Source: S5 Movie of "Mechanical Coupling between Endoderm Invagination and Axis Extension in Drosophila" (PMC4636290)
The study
The authors film gastrulating Drosophila embryos, track cells and measure how their apical shapes change during germband extension (GBE, lengthening of the main body axis), in wild type and mutants, to ask whether forces from outside the tissue contribute.

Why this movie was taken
It is the example posterior view of a Kruppel (Kr) mutant, which lacks most active polarized cell intercalation in the trunk. Left: projected spinning-disc confocal z-stack of the ventral side, cell junctions labelled with ubi-DE-cad-GFP (grey); the posterior end of the embryo is at right. Right: outlines of tracked cells (grey) from the same embryo, with mesodermal and mesectodermal cells excluded; dot colour gives each cell's rate of shape change along the anteroposterior (AP) axis, blue to red, 0 to 0.06 proportion per minute. 61 frames, 30 s apart, 0 to 30 min of GBE, about 20.5 °C. No scale bar; the printed frame label is mirrored.

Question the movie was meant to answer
When and where, if at all, do germband cells change length along the AP axis in a Kr mutant?

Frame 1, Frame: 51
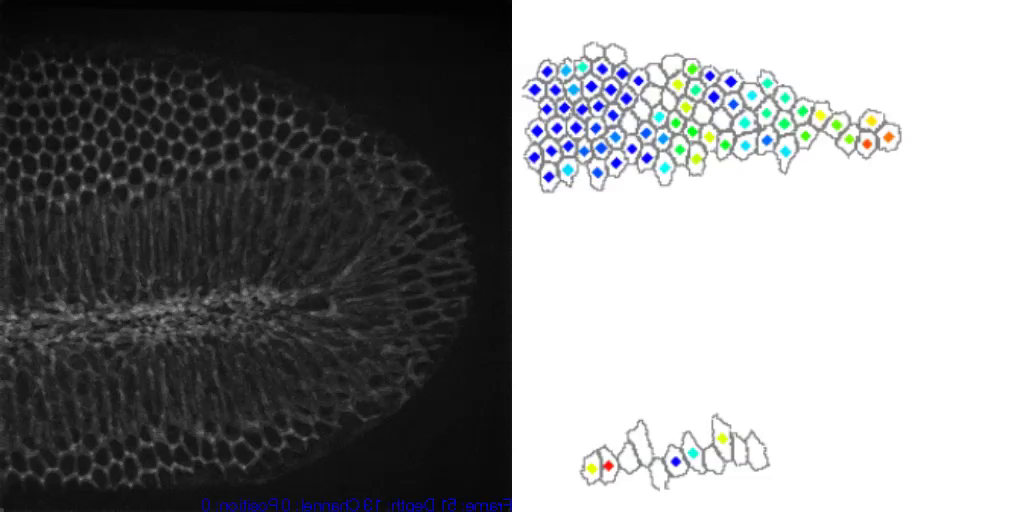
The Drosophila germband is an epithelial sheet whose cells are joined near their apical surfaces by E-cadherin junctions, labelled here by DE-cad-GFP. In wild type it lengthens along the AP axis largely by intercalation: segmental patterning polarizes myosin II, junctions between AP neighbours shrink, and cells exchange neighbours. In this embryo, loss of the gap gene Kr removes much of that active intercalation from the trunk. Any AP stretching that remains could therefore reveal a pull from outside, with the invaginating posterior endoderm (posterior midgut) a plausible source; that pull is not visible here.

The embryo is still internalizing its mesoderm. Cells crowd along the ventral midline with small, bright apices, consistent with apical constriction, while the cells on either side are drawn out towards it along the DV axis, probably pulled by that contraction. Farther laterally, the ectoderm remains a compact polygonal array.

The germband is not uniformly at rest. On the well-tracked flank, most cells farthest from the posterior show AP elongation rates near zero, an intermediate patch shows moderate rates, and the few most posterior cells are among the fastest. This hints at a posterior bias, but few cells carry it, and tracking on the opposite flank is too sparse and mixed to confirm it.

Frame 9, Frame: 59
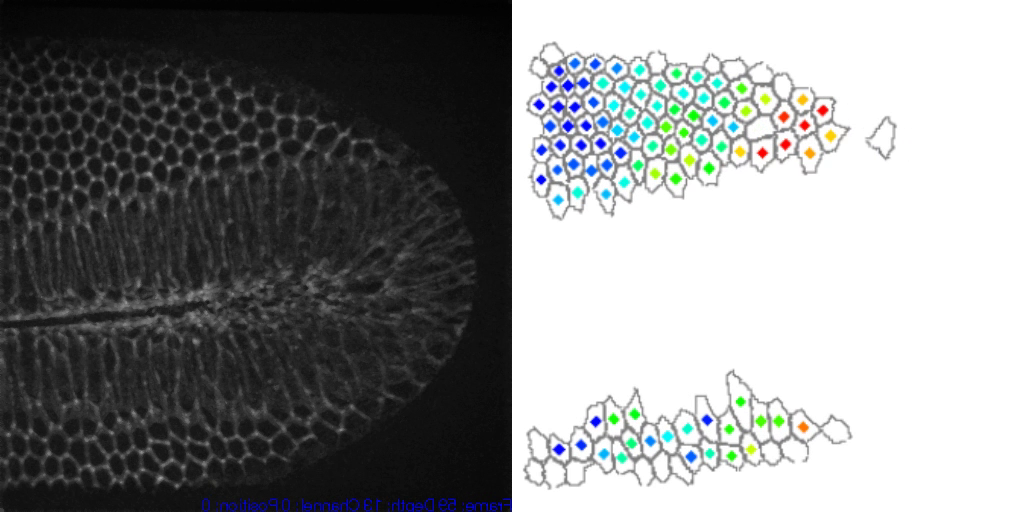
AP stretching is now organized as a gradient: the germband cells nearest the posterior lengthen fastest, and the rate falls away toward the trunk. On the well-tracked flank, a cluster of posterior cells has reached the top of the scale (about 6% per minute), the moderate zone has spread anteriorly over roughly the last four minutes, and the cells farthest from the posterior stay near zero. The opposite flank, now better tracked, shows a similar though noisier trend, which strengthens the earlier hint of a posterior bias.

This pattern fits a pull from the posterior that decays through the sheet, probably from the endoderm, although its invagination is still not visible. Surface curvature could distort rates at the very end.

Meanwhile the mesoderm is folding in: a dark furrow opens along the midline from the trunk side, and both ectodermal flanks move toward it. Flanking cells remain drawn out along DV, so this ventral pull alone would not readily explain AP lengthening.

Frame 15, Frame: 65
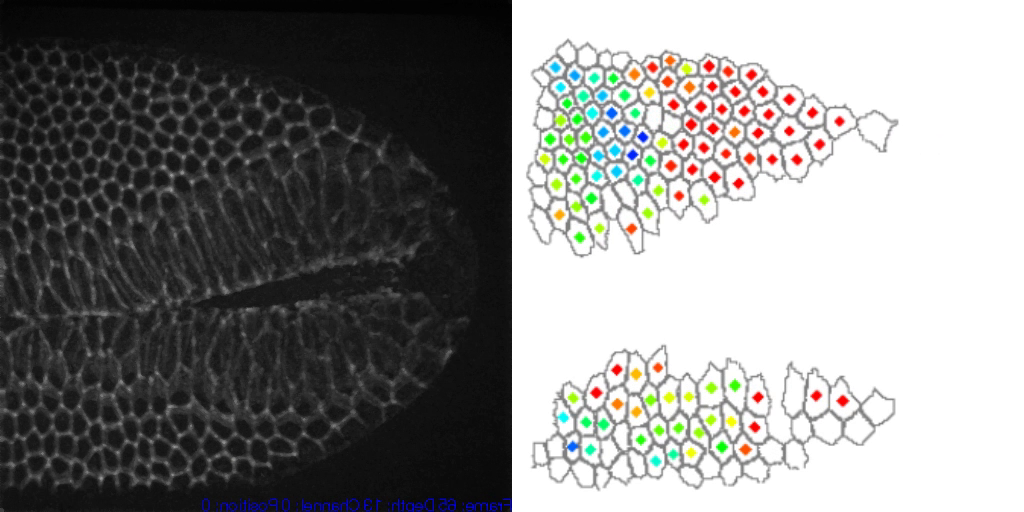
AP stretching surges late in this three-minute interval. For about two minutes only the small cluster nearest the pole on the well-tracked flank holds the fastest rates; elsewhere rates are modest and patchy, and the opposite flank's posterior cells even slow. Within the last minute, nearly the whole posterior half of the well-tracked flank reaches the top of the scale, including cells far from the midline, and its poleward movement nearly doubles. Such a rapid, posterior-weighted onset, in a mutant short of trunk intercalation, supports an external posterior pull, probably the endoderm, whose invagination remains out of view. Curvature is unlikely to create it, because cells tilting over the pole look shorter along AP.

The smooth gradient described earlier no longer holds: slow cells border the fast zone, while cells farther into the trunk stretch moderately.

The mesoderm's disappearance coincides with the surge. The furrow seals to a line along the trunk while the crowded posterior apices sink from view, so the open cleft reaches almost to the pole. The flank's slide towards the midline slows at the same time. In other embryos the mesoderm's DV pull holds back AP cell elongation (PMC11081494), so its easing could help set the timing. Some trunk cells nearest the midline also lengthen along AP, especially on the opposite flank, perhaps recoiling from their DV stretch.

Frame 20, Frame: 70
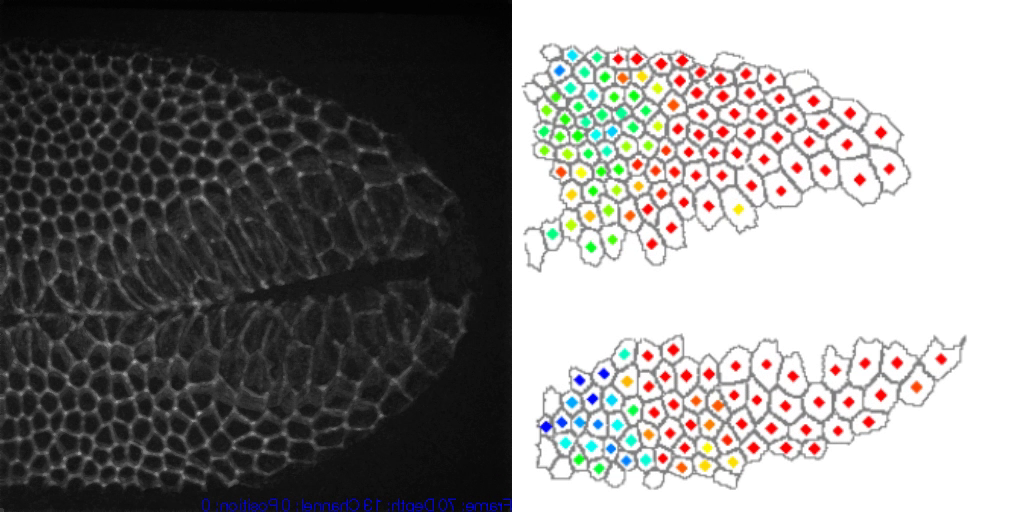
AP stretching is now sustained and bilateral. The opposite flank's posterior cells, mostly moderate at the start, reach the top of the scale within about a minute and largely stay there, while the well-tracked flank keeps its fast zone and extends it slightly toward the trunk. Posterior cells also shift toward the pole and their apices enlarge by roughly 8–11% per minute. Almost all of that gain is AP length, about 7–11% per minute, while DV width barely changes, so the cells are stretching rather than trading DV width for AP length, and many exceed the top of the colour scale. Two-sided stretching strengthens the case for a shared posterior pull, probably from the endoderm, still unseen; tilting around the pole would hide such lengthening rather than exaggerate it.

The pull's reach remains limited. On the well-tracked flank the slow belt largely recovers to moderate rates, but the opposite flank's most anterior cells fall toward zero, leaving a steep posterior-to-trunk difference.

The mesodermal furrow closes only slightly farther posteriorly. Trunk cells beside the sealed midline become less DV-elongated, consistent with easing ventral tension, but their AP rates are mixed, so recoil alone cannot readily explain the broad posterior response.

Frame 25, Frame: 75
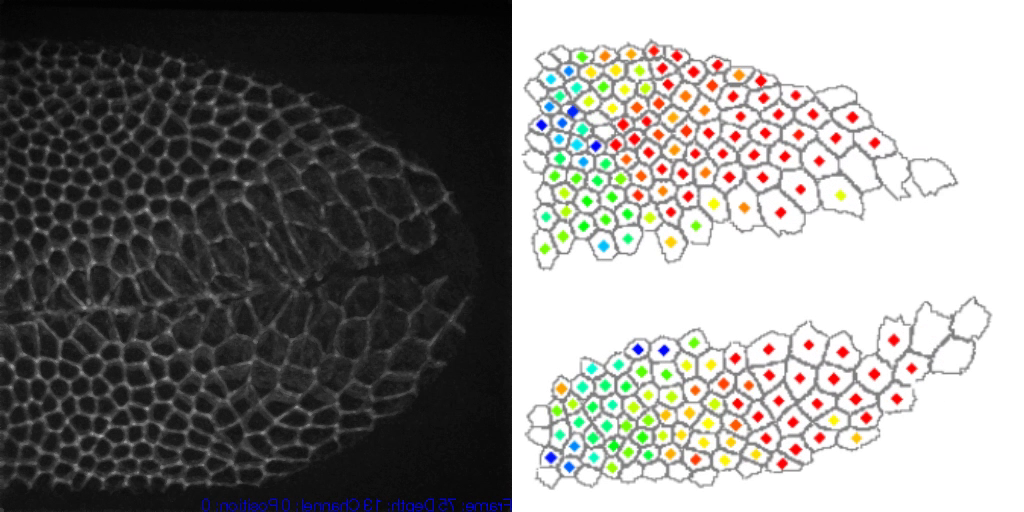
AP stretching persists on both sides but becomes patchier, so the posterior pull appears sustained while its reach changes. On the well-tracked flank, most posterior cells stay at the top of the scale, and over the last minute or so some cells in the former slow belt speed up, while a few in the most anterior trunk drop to near zero. On the opposite flank the fast zone retreats: cells at its trunk-side edge fall from the maximum to moderate rates, leaving the high rates concentrated nearer the pole.

The mesodermal furrow now seals rapidly toward the posterior, reducing the cleft to a short, narrow opening near the pole. The cells flanking it become broader and less drawn out along DV, consistent with ventral tension easing. A few germband cells nearest the sealed midline slow on both flanks, only two of them to near zero, too few and too late in the interval to show that any recoil there has ended.

Fast stretching farther from the midline continues through this slowdown, which favours a separate posterior pull, probably from the still-unseen endoderm.

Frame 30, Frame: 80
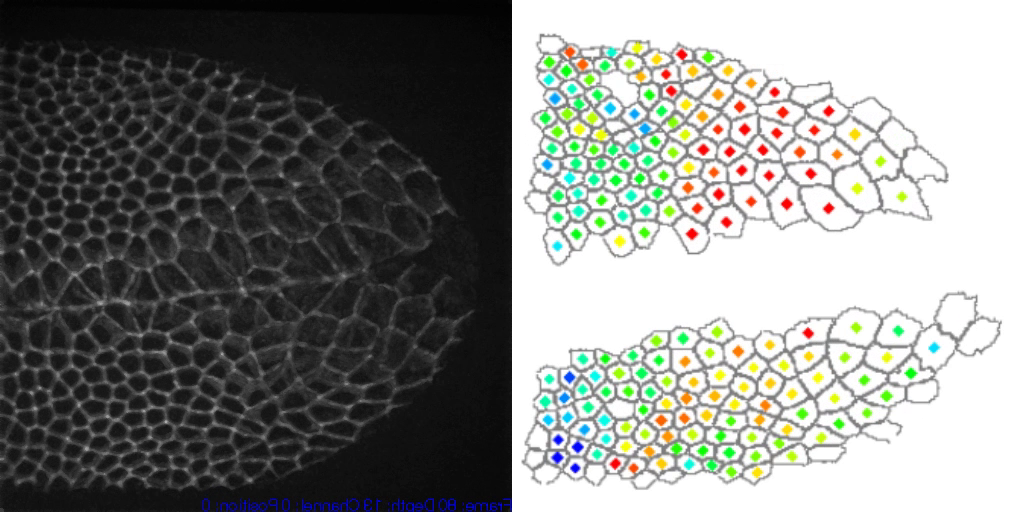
AP stretching has passed its broad peak and is slowing, on the well-tracked flank from the pole inward. There the cells nearest the pole drop first to moderate or low rates, while a band just anterior to them stays near the top of the scale and its trunk-side edge retreats. On the opposite flank, where the fast zone was already shrinking from its trunk side, slowing at the pole starts about a minute later, then in the last half minute spreads through nearly the whole fast zone.

Most slowed cells still lengthen, and the posterior sheet still moves poleward almost as fast as before. The already enlarged pole cells may therefore be resisting further extension, although a weakening posterior pull remains possible. Cells tilting around the pole could also lower the apparent rate at the tip, though less readily across the whole flank.

The mesodermal cleft is now sealed almost to the pole, with no matching burst of AP stretching. On the opposite flank, the near-zero midline cells recover to moderate or higher rates within about a minute and a half.

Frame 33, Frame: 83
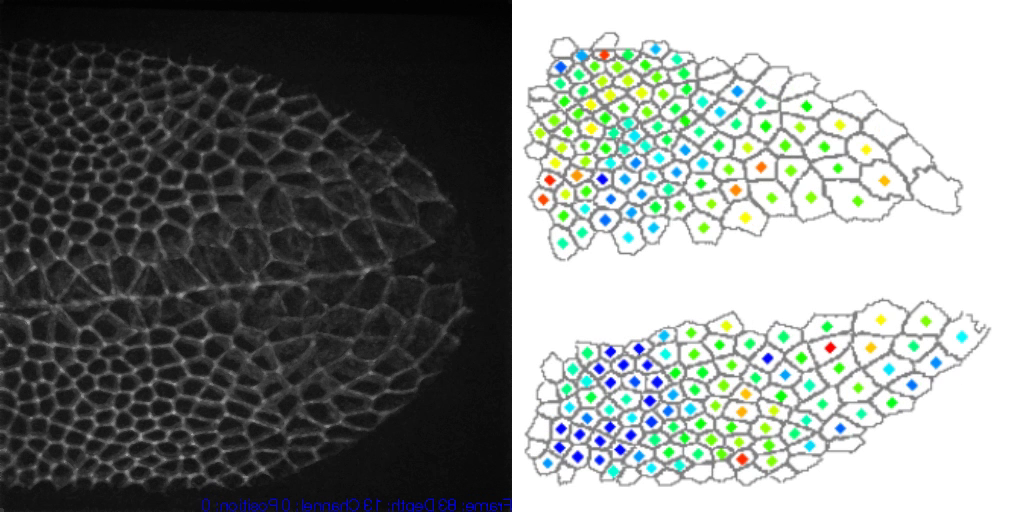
The broad burst of AP stretching collapses in this interval, leaving most posterior cells lengthening only moderately. On the well-tracked flank, the fast zone weakens only slightly in the first half minute, then slows within about a minute, starting in its lateral and trunk-side cells. A few cells toward the midline stay fast longest, and some pole cells briefly speed up, so this phase does not run simply from the pole inward. On the opposite flank a few posterior cells regain high rates for half a minute, a small rebound on average, before the decline resumes patchily, including near the pole.

Poleward movement of the posterior cells drops by about a third to two fifths on both flanks at the same time. That parallel loss of speed and stretching favours a shared posterior pull that is weakening, although stiffening of stretched cells remains possible. The posterior apices still enlarge, at about 4–5% per minute, so the tissue is slowing rather than springing back.

Many of the opposite flank's trunk cells now sit at the scale's zero end, which could also hide slight shortening. The other trunk stretches moderately, so the posterior-to-trunk contrast persists mainly on one side.

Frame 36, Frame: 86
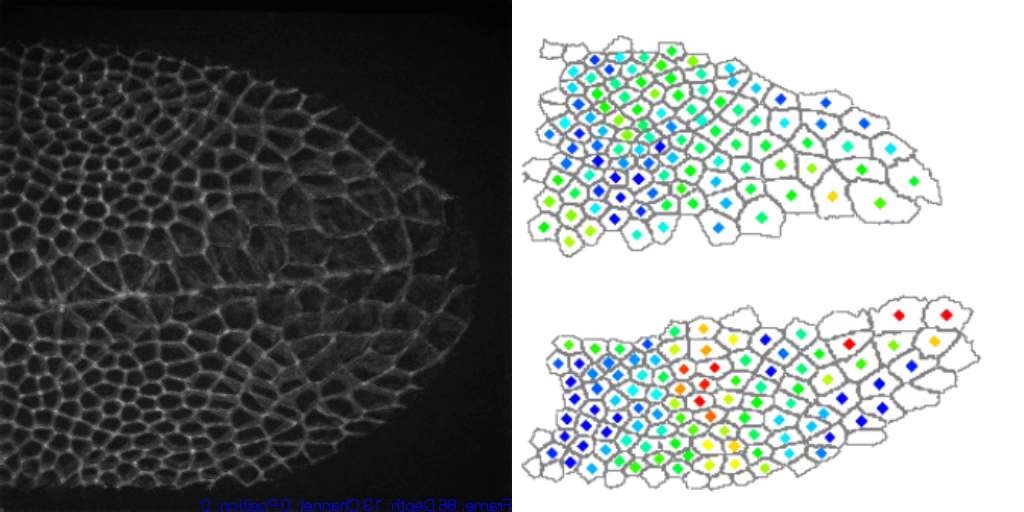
AP stretching becomes local rather than broad, and the two flanks differ in pattern. On the well-tracked flank, a few cells near the pole speed up for half a minute, then most of the posterior slows to moderate rates, with the lateral edge falling lowest. Its trunk also slows, with more cells near zero. On the opposite flank, a band between the small trunk cells and the larger posterior cells speeds up and persists, spreading slightly trunkward, while lateral cells near the pole drop to near zero.

A pull fading uniformly would not by itself produce such different patterns, but a shared, weaker pull acting on unevenly resistant tissue could. Posterior cells on both sides still drift poleward, slower than during the burst, so the sheet is still being drawn or pushed that way. Strain may be passing to less-stretched neighbours as enlarged cells resist, though local tension differences could also produce the band.

The posterior cleft is now closed, removing an open gap between the flanks. Two midline-side cells at the opposite flank's tip reach maximum only in the final half minute, where curvature makes rates least reliable.

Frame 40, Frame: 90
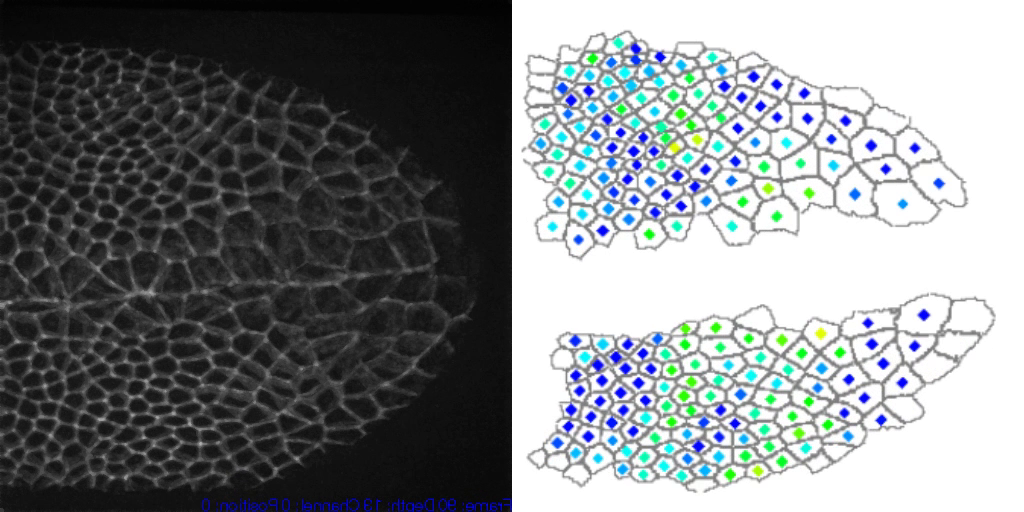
AP stretching has largely ended near the pole, and the original posterior-high gradient is now inverted there. On the opposite flank, the fast band and the two tip cells lose their maximal rates within half a minute, and almost all pole cells then stay near zero. That band's surge was therefore brief, and the tip jump was probably unreliable. The well-tracked flank's posterior cells stay moderate for half a minute, then slow to low or near-zero rates. Moderate lengthening survives in patches between pole and trunk on both flanks, extending near the midline.

Poleward movement of the large posterior cells slows by a further fifth to a third, to less than half its speed during the burst. With movement and stretching declining together, a weakening pull is at least as likely as strain passing from resisting pole cells to their less-stretched neighbours. Curving out of view could also hide lengthening at the pole. The zero floor could hide shortening in single cells, but the posterior cells as a group do not shorten.

Most of the opposite trunk ends near zero; the other trunk slows, then partly recovers to low rates, showing no compensating burst of elongation.

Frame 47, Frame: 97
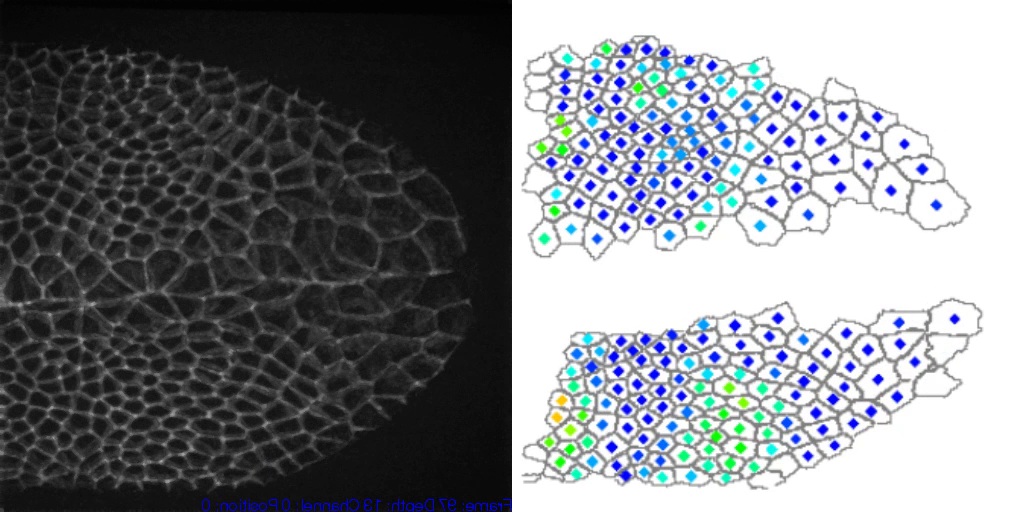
AP stretching has now nearly ceased through the posterior germband. The intermediate patches slow over about two and a half minutes, leaving most posterior cells on both flanks near zero. The opposite flank's pole cells jump to maximum for a single half-minute step, but most drop back at once, so this is probably a measurement or curvature artefact rather than renewed pulling.

Posterior cells nevertheless keep drifting poleward, only slightly more slowly, and the well-tracked flank's former tip cell passes out of view. The tissue is therefore still being displaced without much further stretching, perhaps because germband behind it follows. Motion alone cannot show that the pull persists, and shortening could be hidden at the scale's floor.

On the well-tracked flank, lateral trunk cells lengthen moderately for about a minute and a half, then slow. The opposite flank ends with a moderate lateral patch and faster cells at its trunk-side edge. These scattered responses weaken my suggestion that strain passes steadily from pole cells to their neighbours.

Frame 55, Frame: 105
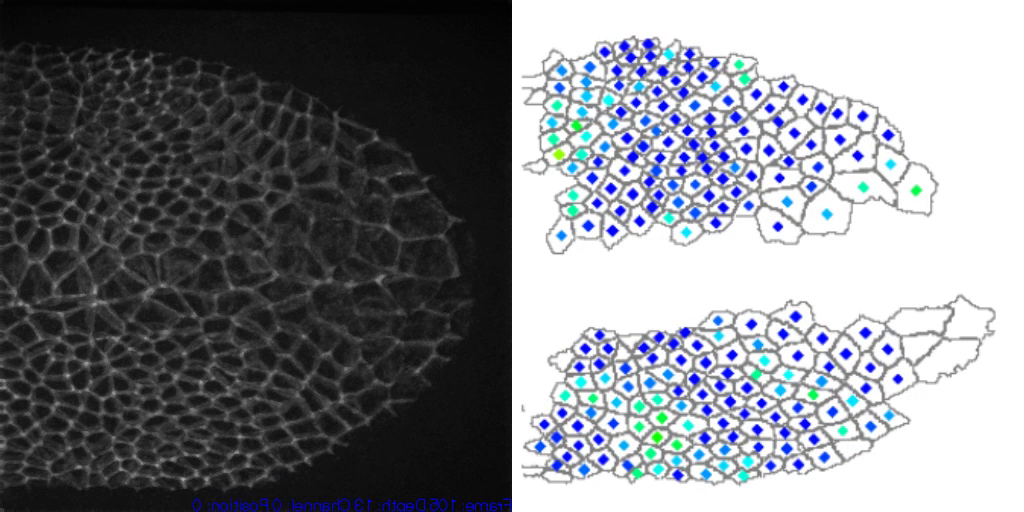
The posterior germband has entered a low-strain phase: most cells between trunk and pole stay near zero AP elongation on both flanks, so the earlier broad response does not return. The poleward drift also fades. It still carries the sheet along early in the interval, taking more of the well-tracked flank's tip cells out of view, but slows steadily over the last three minutes and has nearly stopped at the end. Whatever moved the sheet, whether pull, or flow of germband behind it, is therefore spent or balanced; average outlines show no clear shortening.

What stretching remains is local. On the opposite flank, the posterior lateral patch fades, then a small trunk group near the midline briefly reaches maximum before dropping back; moderate rates persist laterally in the trunk. This burst lies far from the pole and involves few cells, so it probably reflects local tension, residual rearrangement or tracking noise rather than renewed endodermal pull. On the well-tracked flank, patchy trunk stretching dies away, apart from a slight rise at its anterior edge in the last half minute. A few midline-side pole cells rise to low or moderate rates over the last two minutes, possibly a weak residual pull, but curvature is strongest there.

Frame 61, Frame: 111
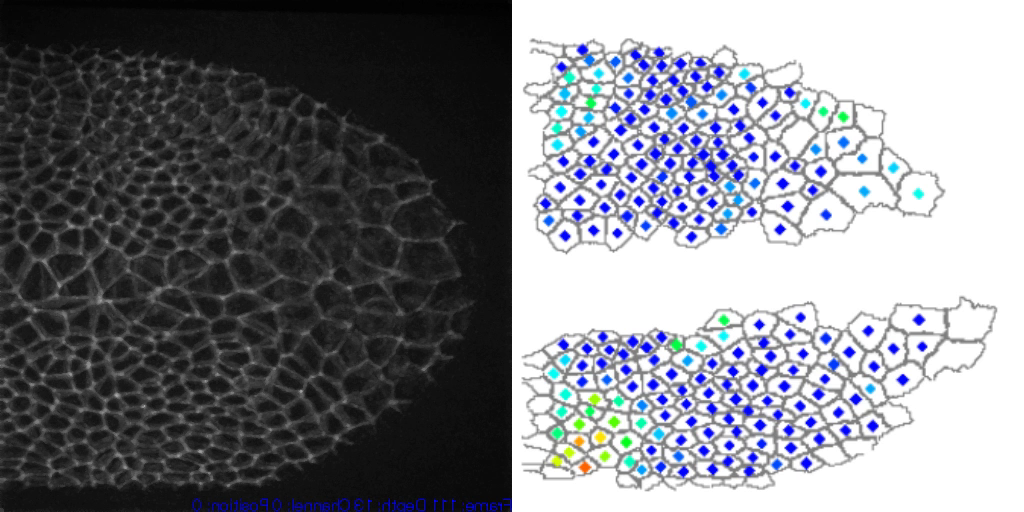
The posterior germband has almost stalled. Most cells between trunk and pole stay near zero AP elongation on both flanks, and the poleward drift, already nearly spent, adds only a small fraction of a cell diameter. With stretching and displacement now both low, any endodermal pull is probably weak or balanced by tissue resistance. The large posterior apices do not visibly recoil; outlines allow slight shortening, about 1% per minute on average, but that is close to measurement noise.

The well-tracked flank's midline-side pole cells stay moderate for about a minute, then fall to near zero before a slight late rise. This weakens my suggestion of a residual pull there.

Stretching is now strongest far from the pole. The well-tracked trunk speeds up for about a minute, then mostly slows. On the opposite flank, the intermediate lateral patch fades while lateral cells at the trunk end accelerate, dip briefly, then spread their high rates to neighbours. That distance and one-sidedness argue against renewed posterior pull; local tension or residual rearrangement is likelier, although tracking at the field edge could exaggerate the rates.

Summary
The germband is an E-cadherin-joined sheet that, in wild type, extends largely by myosin-driven cell intercalation. The Kr mutation removes most of this from the trunk, so the remaining AP stretching can reveal external forces. At 0 min (Frame 51), the mesoderm was internalizing, flanking cells were drawn out along DV, and only a few posterior cells stretched fast. By 4 min a posterior-high gradient had formed. Stretching surged at about 7 min, just as the last posterior mesodermal apices sank inside, and covered both posterior flanks by 9.5 min (Frame 70). Most posterior cells were then at the top of the scale, and their outlines lengthened by about 7–11% per minute with little DV narrowing. Sealing of the remaining cleft toward the pole, between about 9.5 and 17.5 min, brought no second burst. Rates collapsed to moderate by 16 min (Frame 83), and pole cells were near zero by 19.5 min (Frame 90). Poleward movement peaked with the burst, fell to less than half by 19.5 min, and had nearly stopped by 27 min (Frame 105); by 30 min (Frame 111) the posterior had almost stalled. A posterior pull, probably from the invaginating endoderm, best fits this sequence, but the endoderm was never visible.

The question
Yes: germband cells lengthen along AP in this Kr mutant, mainly in the posterior half, from about 4 to 16 min and peaking around 9.5–12 min. Frames 59–75 show the rise and peak; Frames 83 and 90 show the decline. At the peak, cell elongation accounts for most of the tissue's AP extension in this field. Trunk cells stretch less and more patchily, and from about 23 min only local patches remain. The movie answers when and where clearly for the tracked cells, but only partly at the start, when one flank is poorly tracked, and at the curved pole. The colour scale hides shortening below zero and rates above 6% per minute. The cause is only inferred from this embryo. Companion movies support it: a wild-type embryo and a twi mutant, which lacks mesoderm invagination, show similar posterior bursts, so Kr loss and mesoderm do not create it. A Kr; tsl embryo, also without the terminal patterning that tsl supports (PMC6777369) and so probably without the endodermal pull, shows only a weaker, patchier rise, averaging about 3.6% per minute at most near the pole against nearly 6% here. These are single examples.

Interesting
1. Posterior apices enlarge during the burst and stay large at 30 min. The sheet may remodel and keep its new shape, or continued tension may hold it. The enlargement is fairly certain, because tilting at the pole would hide AP lengthening; the mechanism is not. Laser-cut junctions at 10 and 30 min and compare recoil, correcting areas for curvature.

2. Stretching stops before displacement does: pole cells are near zero by 19.5 min yet drift until about 27 min. By 23 min the well-tracked trunk moves as fast as the pole, so the visible sheet slides almost as a block and any lengthening must lie mainly outside the field. Confidence is moderate. Light-sheet imaging of the whole germband and endoderm, with signed strain rates, would locate it.

3. The surge begins as the posterior mesoderm disappears. Mesoderm invagination is known to slow AP elongation (PMC11081494), so its release may set the timing of a pull it does not cause. Confidence is low from one embryo. Align surge onset with mesoderm closure across embryos, and compare twi and Kr; twi.

